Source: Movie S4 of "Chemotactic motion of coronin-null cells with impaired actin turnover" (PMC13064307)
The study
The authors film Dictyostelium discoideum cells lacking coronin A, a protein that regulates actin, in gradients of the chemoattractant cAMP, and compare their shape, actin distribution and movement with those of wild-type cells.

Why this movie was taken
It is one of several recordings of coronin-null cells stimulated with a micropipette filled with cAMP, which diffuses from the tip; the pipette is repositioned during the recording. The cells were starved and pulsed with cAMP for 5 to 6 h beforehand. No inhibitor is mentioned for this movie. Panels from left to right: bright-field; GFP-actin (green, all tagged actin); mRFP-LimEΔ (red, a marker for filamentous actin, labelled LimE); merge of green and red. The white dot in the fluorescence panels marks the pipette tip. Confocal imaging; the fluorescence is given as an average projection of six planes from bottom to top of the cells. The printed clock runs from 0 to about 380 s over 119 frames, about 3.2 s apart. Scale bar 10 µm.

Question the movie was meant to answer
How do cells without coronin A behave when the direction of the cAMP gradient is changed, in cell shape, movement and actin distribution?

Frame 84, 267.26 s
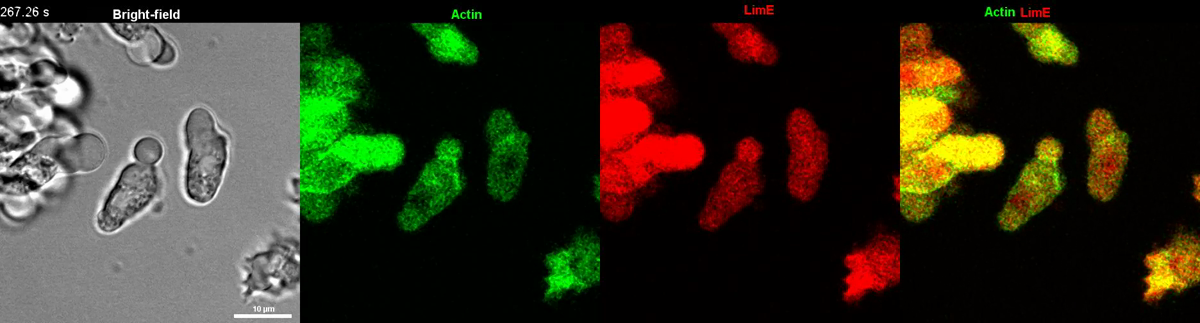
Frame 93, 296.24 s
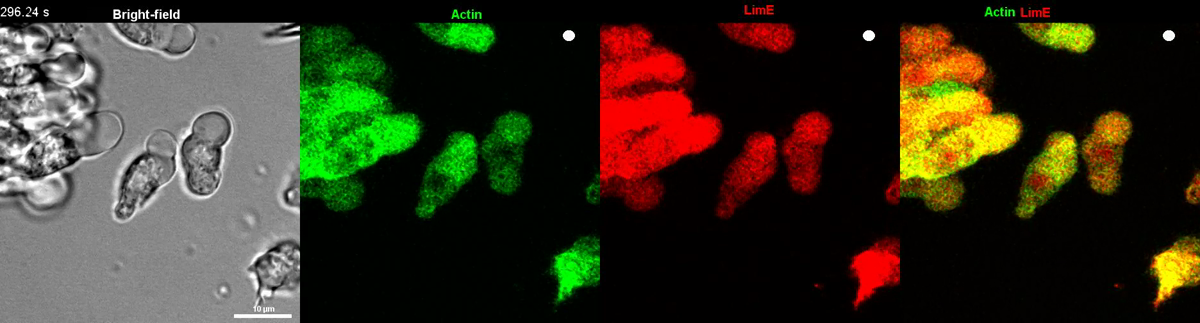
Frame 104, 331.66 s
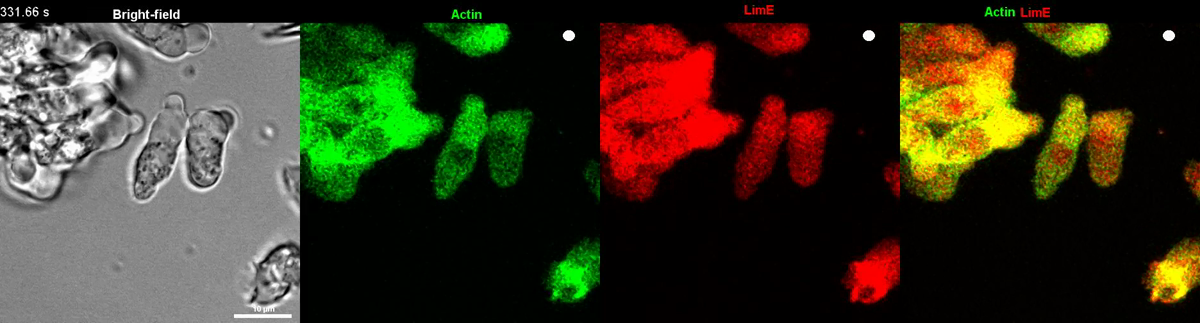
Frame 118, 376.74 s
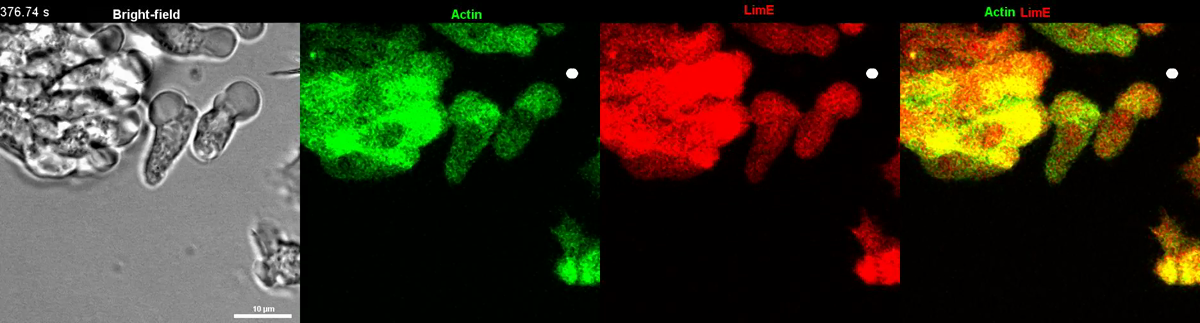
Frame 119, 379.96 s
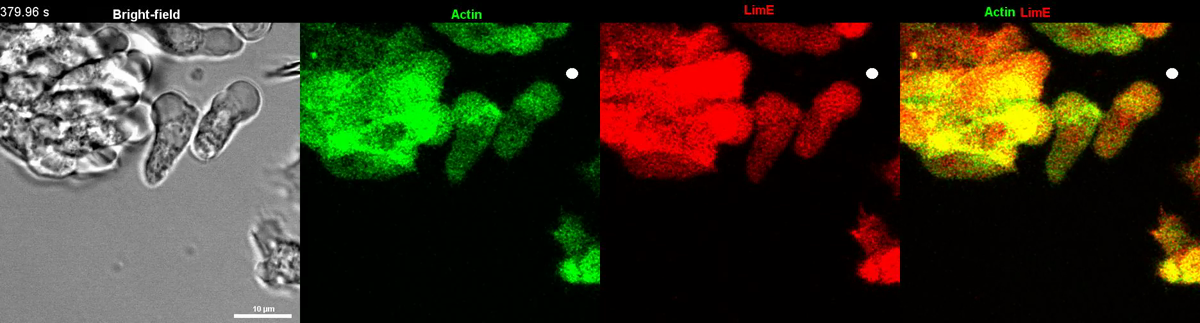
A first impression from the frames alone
Uncleared actin cortex may deflect the next lobe and so cause steering errors. Seen: in the left cell at 245-267 s GFP-actin stays as a line along the pipette-facing flank while the new lobe swells on the other side. In the right cell at 280 s GFP-actin stays along the old front's flank while the lobe swells away from the pipette. At 374-380 s the left cell keeps GFP-actin at its pipette-facing corner while its lobe faces the cluster. Inference: cAMP may correctly build actin on the up-gradient side, but if that cortex is not dismantled it stiffens there and pressure exits beside it, so the lobe misses the target. This would link slow actin disassembly without coronin A to poor steering by a mechanical route, without faulty gradient sensing. Counter-example: at 219 s the lobe emerges directly beyond the actin edge.

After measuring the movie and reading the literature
Leftover actin does not reliably steer new lobes
In amoebae lacking coronin A, lines of actin sometimes linger beside a swelling lobe, but across 103 lobes in three cells new lobes did not consistently avoid actin-rich edges, so these movies do not support leftover actin as a general cause of misdirected lobes.

The reader proposed that actin built on the side facing the pipette, if not dismantled in cells lacking coronin A, stiffens that side so that the next lobe escapes beside it and misses the target. Stiffness, actin turnover and the direction of signalling were not measured in these movies, so the mechanism is untested. What can be tested is whether lobes avoid actin-rich edges.

One of the three quoted episodes is clean. In the left cell at 242-264 s a line of GFP-actin runs down the pipette-facing flank before the lobe appears, and the lobe swells to the other side, about 50 degrees off course. The line is 1.5-1.8 times brighter than nearby cytoplasm in GFP-actin and 1.1-1.35 times in LimE. In the right cell at 280 s a fainter line is real, but the pipette had just been moved and a neighbour is adjacent. The episode near 370 s is a broad bright corner in a crowded cell.

I segmented both cells and found 47 lobes. Compared with equal arcs of the same front, actin under a coming lobe was at the 47th percentile. Among 25 lobes more than 20 degrees off, 13 lay on the actin-poorer side, which is chance. Cortical actin did not predict outward motion once direction to the pipette was allowed for, although that direction did, and the code recovered a synthetic effect. In the third cell, from another movie, only 3 of 20 off-course lobes lay on the actin-poorer side. A fourth cell had too few off-course lobes.

Some results favour the reader. Late in the movie, 13 of 16 lobes more than 25 degrees off began at below-median actin, and one correlation reached -0.55. Both were picked after looking, at least nine of the sixteen lobes had a neighbour at the front, and a second measure in the same window was null. Simulation also shows that a twofold avoidance would usually be missed. An occasional local effect therefore remains possible.

The source paper attributes off-course protrusions to competition, with the one facing the gradient winning, and does not relate actin lines to lobe angle. Actin scars beside rounded protrusions are known from wild-type blebs. The best reading is ordinary actin remnants in two cells, with no demonstrated control over lobe direction in three.

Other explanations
1. Reader's model, uncleared actin deflects the lobe. For: episode 1; late-window results (13 of 16; rho -0.55). Against: 13 of 25 over the whole movie, 3 of 20 in MOESM3, counter-examples. By simulation, total avoidance of the brightest 30% of the front would be detected 96% of the time, fourfold avoidance 42%, twofold 6%; a weak or occasional effect is not excluded. About 15% for some real local effect.
2. Contact or crowding. For: at least 9 of 16 late off-course lobes have a neighbour at the front. Against: episode 1 and MOESM3 are free. About 10% as main cause.
3. Moving pipette: episodes 2 and 3 follow or overlap moves; episode 1 does not. About 5% alone.
4. Lobes born at concave flanks, as published for blebs (PMC5532237). Against: lobes came from more convex front, concavity percentile 0.38, p=0.007. About 3%.
5. Display artefact: saturation rises in the GFP and red panels as the cluster enters, red was bleach-corrected; neither makes a GFP line lasting several frames. About 2%.

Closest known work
Nearest: PMC5532237 (opened in passages). Chemotaxing wild-type Dictyostelium blebs leave the old cortex as an F-actin scar that is degraded, and blebs tend to form beside pseudopods at concave flanks. Same: an actin line at the old edge beside a rounded lobe. Differs: wild type under agarose, no claim that a scar deflects the next bleb; here lobes arise from convex front. Left as new: only the description of such lines in 2 coronin-null cells and a null test of steering.
PMC13064307 (source, opened): same cells, competing protrusions, no scar steering.
PMC12699424 (opened, abstract only): old-cortex disassembly modulates bleb size, not direction.
PMC5800805 (opened in passages): actin assembly mutants and blebbing, no steering by remnants.
PMC12088397 (seen in search only): competing pseudopods set direction.
No paper found proposing that uncleared cortex deflects the next lobe.

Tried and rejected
Ring intensity under lobes (36 of 47 lower) vanished with equal arcs on the same contour. The late-window correlation and the 13 of 16 count were not accepted as support: post hoc, mostly crowded, absent before frame 76 and in MOESM3, and not matched by the left-right measure. Concave-flank origin was tested and came out reversed. One failed segmentation in MOESM2 was dropped. A first ridge script failed and was rewritten.

